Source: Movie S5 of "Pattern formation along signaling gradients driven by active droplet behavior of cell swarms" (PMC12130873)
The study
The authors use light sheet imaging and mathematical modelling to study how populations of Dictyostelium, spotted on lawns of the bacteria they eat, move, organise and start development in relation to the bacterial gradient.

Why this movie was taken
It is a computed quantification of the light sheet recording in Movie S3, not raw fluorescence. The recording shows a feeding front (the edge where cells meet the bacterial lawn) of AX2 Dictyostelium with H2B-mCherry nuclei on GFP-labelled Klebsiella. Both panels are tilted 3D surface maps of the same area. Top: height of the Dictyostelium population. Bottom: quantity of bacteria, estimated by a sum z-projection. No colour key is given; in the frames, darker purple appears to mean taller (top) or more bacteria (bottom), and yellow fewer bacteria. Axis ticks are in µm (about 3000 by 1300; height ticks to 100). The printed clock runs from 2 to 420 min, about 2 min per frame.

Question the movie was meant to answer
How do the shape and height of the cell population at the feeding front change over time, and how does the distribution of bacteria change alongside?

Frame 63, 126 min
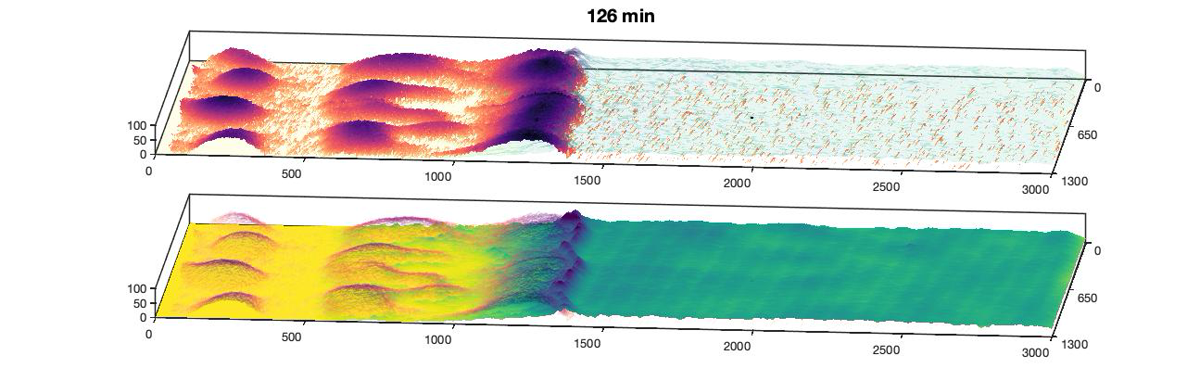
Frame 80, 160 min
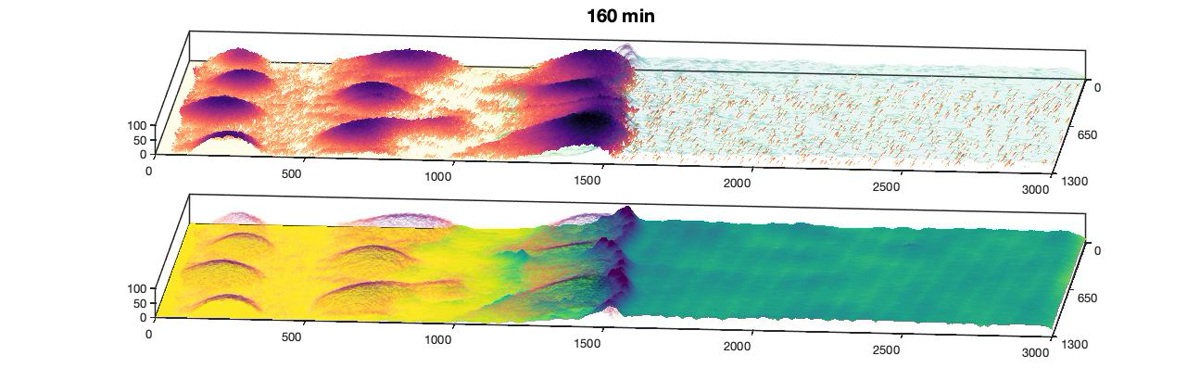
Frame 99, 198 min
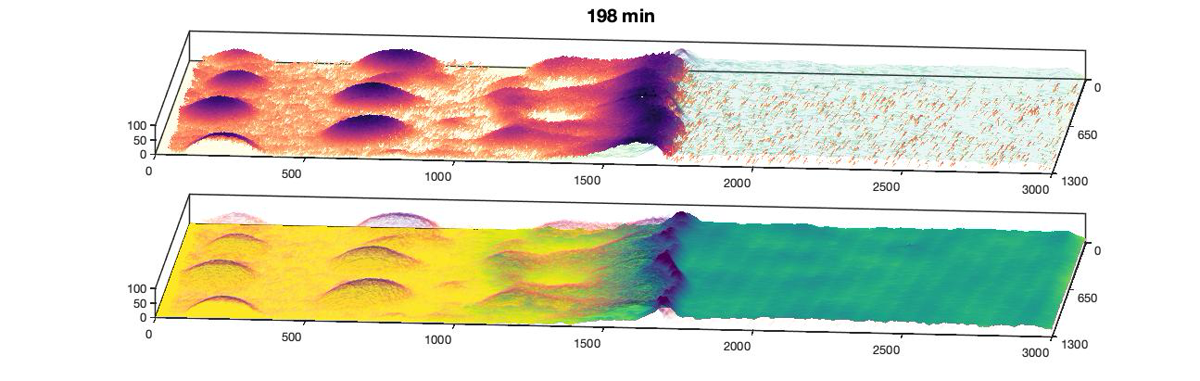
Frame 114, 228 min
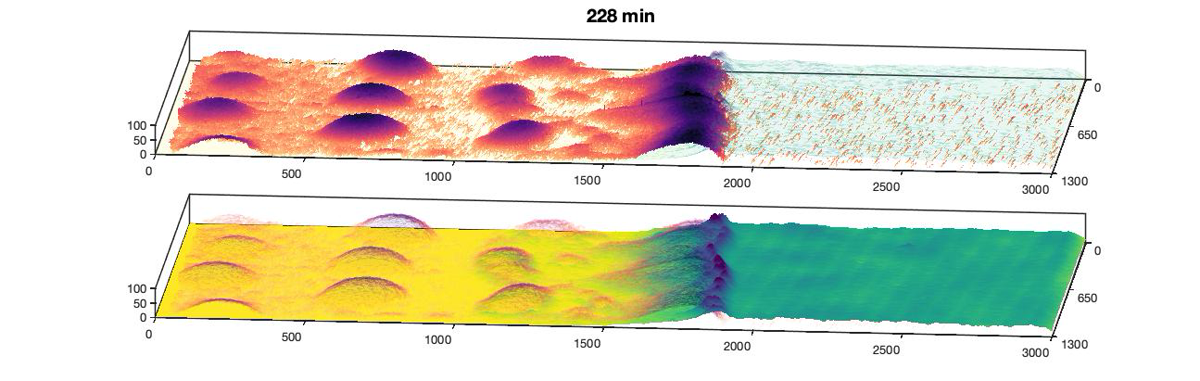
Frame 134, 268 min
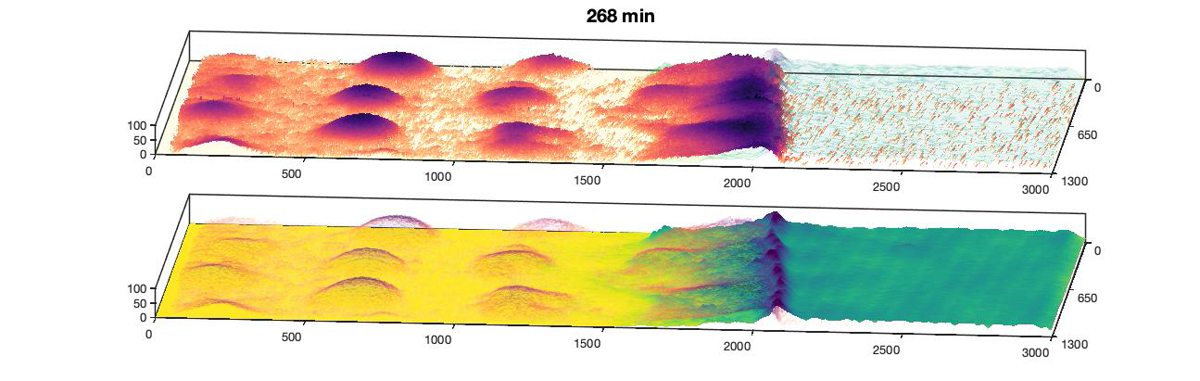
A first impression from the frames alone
Leftover bacterial patches seem to mark where the next mounds form. Seen: a bacterial patch stays almost stationary behind the front at 120-180 min and is gone by 192 min. A third-batch mound then rounds up at nearly the same place, still with bacterial signal in it at 204-228 min. The sequence appears to repeat: a far-margin patch at 252-276 min precedes a fourth-batch far-side mound, and a near-side patch at about 348-372 min precedes a fifth-batch near-side mound. Known: bacteria release folate, which attracts vegetative amoebae. Inference: ungrazed refuges may act as local attractants that hold stragglers and pin the swarm's rear, so cohesion might amplify a site chosen by food. The notes treated the patches only as delayed grazing. Three cases read from tilted maps are few, and both patch and mound could simply mark where the tail ends.

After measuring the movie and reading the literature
Leftover food arcs mark many next clumps
In one recording of amoebae eating across a bacterial lawn, arcs of uneaten bacteria appeared at the swarm's trailing edge and, at 7 of 7 strong arcs, that edge then turned back and a clump was later left nearby; whether the food causes this is untested, and another recording shed a clump without any such arc.

What speaks against a general rule comes first. Only one recording shows the arcs. Movie S4, a second dataset, sheds a clump without one: the arc measure stayed at 0.13 of the front rim or less in 15 of 15 frames, while a synthetic arc was recovered clearly in 14. Within the main recording, 1 of 8 clumps has no strong arc, the brightest arc gave only a small edge clump, swarm mass predicts clump position better in 2 of 3 batches, and the rear often reverses where arcs are weak.

What remains is clear in Movie S3, the top view of the same recording. The patches in S5 are thin arcs of bacteria along the swarm's trailing edge. In three successive batches I counted 7 strong arcs. Six of 7 lay within 60 um, sideways, of a clump that formed later; the mean was 45 um against 140 um for random placement. They also did slightly better than the previous batch's clump positions, 40 against 82 um on average. These peaks were partly chosen after seeing the data.

The order is the strongest point. At 7 of 7 arcs, the arc appeared while the swarm rear was still moving forward at 2.3-4.6 um/min; 10-30 min later the rear reversed, going back 33-90 um in all. One edge lane is uncertain, as wider-window tracking showed no net reversal there. Old mounds nearby moved under 12 um, so it is not drift. Arc strength predicts rear velocity 10 min later (r = -0.50; -0.24 after length, mass and current velocity). Five of 6 tracked arcs then drifted backwards.

The cause is untested. Bacteria release attractants for feeding amoebae (established knowledge), so arcs may pull cells back. A relaxing tail could instead push bacteria, as cells do at the front. Neither can be decided without tracked cells or a moved patch.

The source paper already reports the core: the gradient reverses at the rear, the rear stalls, and shedding follows. It maps this across the width of the same data and plots negative rear velocities, and reads it as lost positional information. Its simulation, as plotted, has a monotone bacterial profile and a rear that slows without reversing, so the backward movement is left open. New here are the discrete arcs, their counted order and their backward drift. The nearest other paper opened, PMC4794234, has exhausted attractant behind the wave and undirected followers. I rank this as a modest addition to a known pattern.

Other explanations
1) Droplet relaxation: a tail that has lost guidance spreads and pushes loose bacteria into an arc. For: 5 of 6 arcs drift backwards and the far arc brightens 0.72 to 1.15; reversal without strong arcs; cells push bacteria at the front. Against: arcs appear in 7 of 7 cases while the rear is still advancing. The paper's own simulation, with a monotone bacterial profile, shows a rear that slows but stays positive in Fig. 3E, so as plotted it does not give the backward movement. About 40%; may coexist with attraction.

2) Common cause: mass or lane memory sets both. For: mass beats arcs in 2 of 3 batches; 4 of 6 later clumps lie within 85 um of a clump of the previous batch. Against: batch 3, arcs 0.80 against mass 0.47. About 30%.

3) Geometry: both simply mark the tail end. Explains the match along travel, not the lateral match. About 10%.

4) Artefact: drift, flash, colour bleed. Drift excluded by mounds; the flash is confined to the lawn near 158 min. Under 3%. Max projection cannot say whether an arc lies under or outside cells.

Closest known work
PMC12130873 (source, opened) is nearest: same recording, rear gradient reversal, stall, shedding. What is left as new: discrete arcs, counted order (7 of 7 before reversal), backward drift, and the test of arcs against clump position.

PMC4794234 (opened, passages): self-generated gradients; cells behind the wave detect no attractant, are undirected, and surplus cells are left behind. Same: cells left behind. Different: attractant exhausted behind, no leftover food, no clumps.

PMC7066204 (abstract only): robustness of self-generated cues; no rear remnants.

PMC5969738, PMC5476428, PMC5840232 (abstracts only): Dictyostelium chemotaxis to folate and live bacteria; make attraction plausible, no swarm rears.

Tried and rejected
Automatic patch detection in the S5 rendering: front finder failed on some frames, mask merged with the swarm. Automatic 3D ridge linking merged arcs with in-swarm texture. Rear-anchored arc positions follow the rear by construction; fixed windows used for velocities. A check crashed after two lanes because the front was undefined at the image edge. First S4 tophat had no positive control and picked texture; replaced by an unmixed measure with a synthetic arc. Stage drift rejected. Attraction by cell tracking: not runnable on these files. Searches on residual bacteria, rear attractants and grazing gave no matching report; one on feeding fronts returned the source.

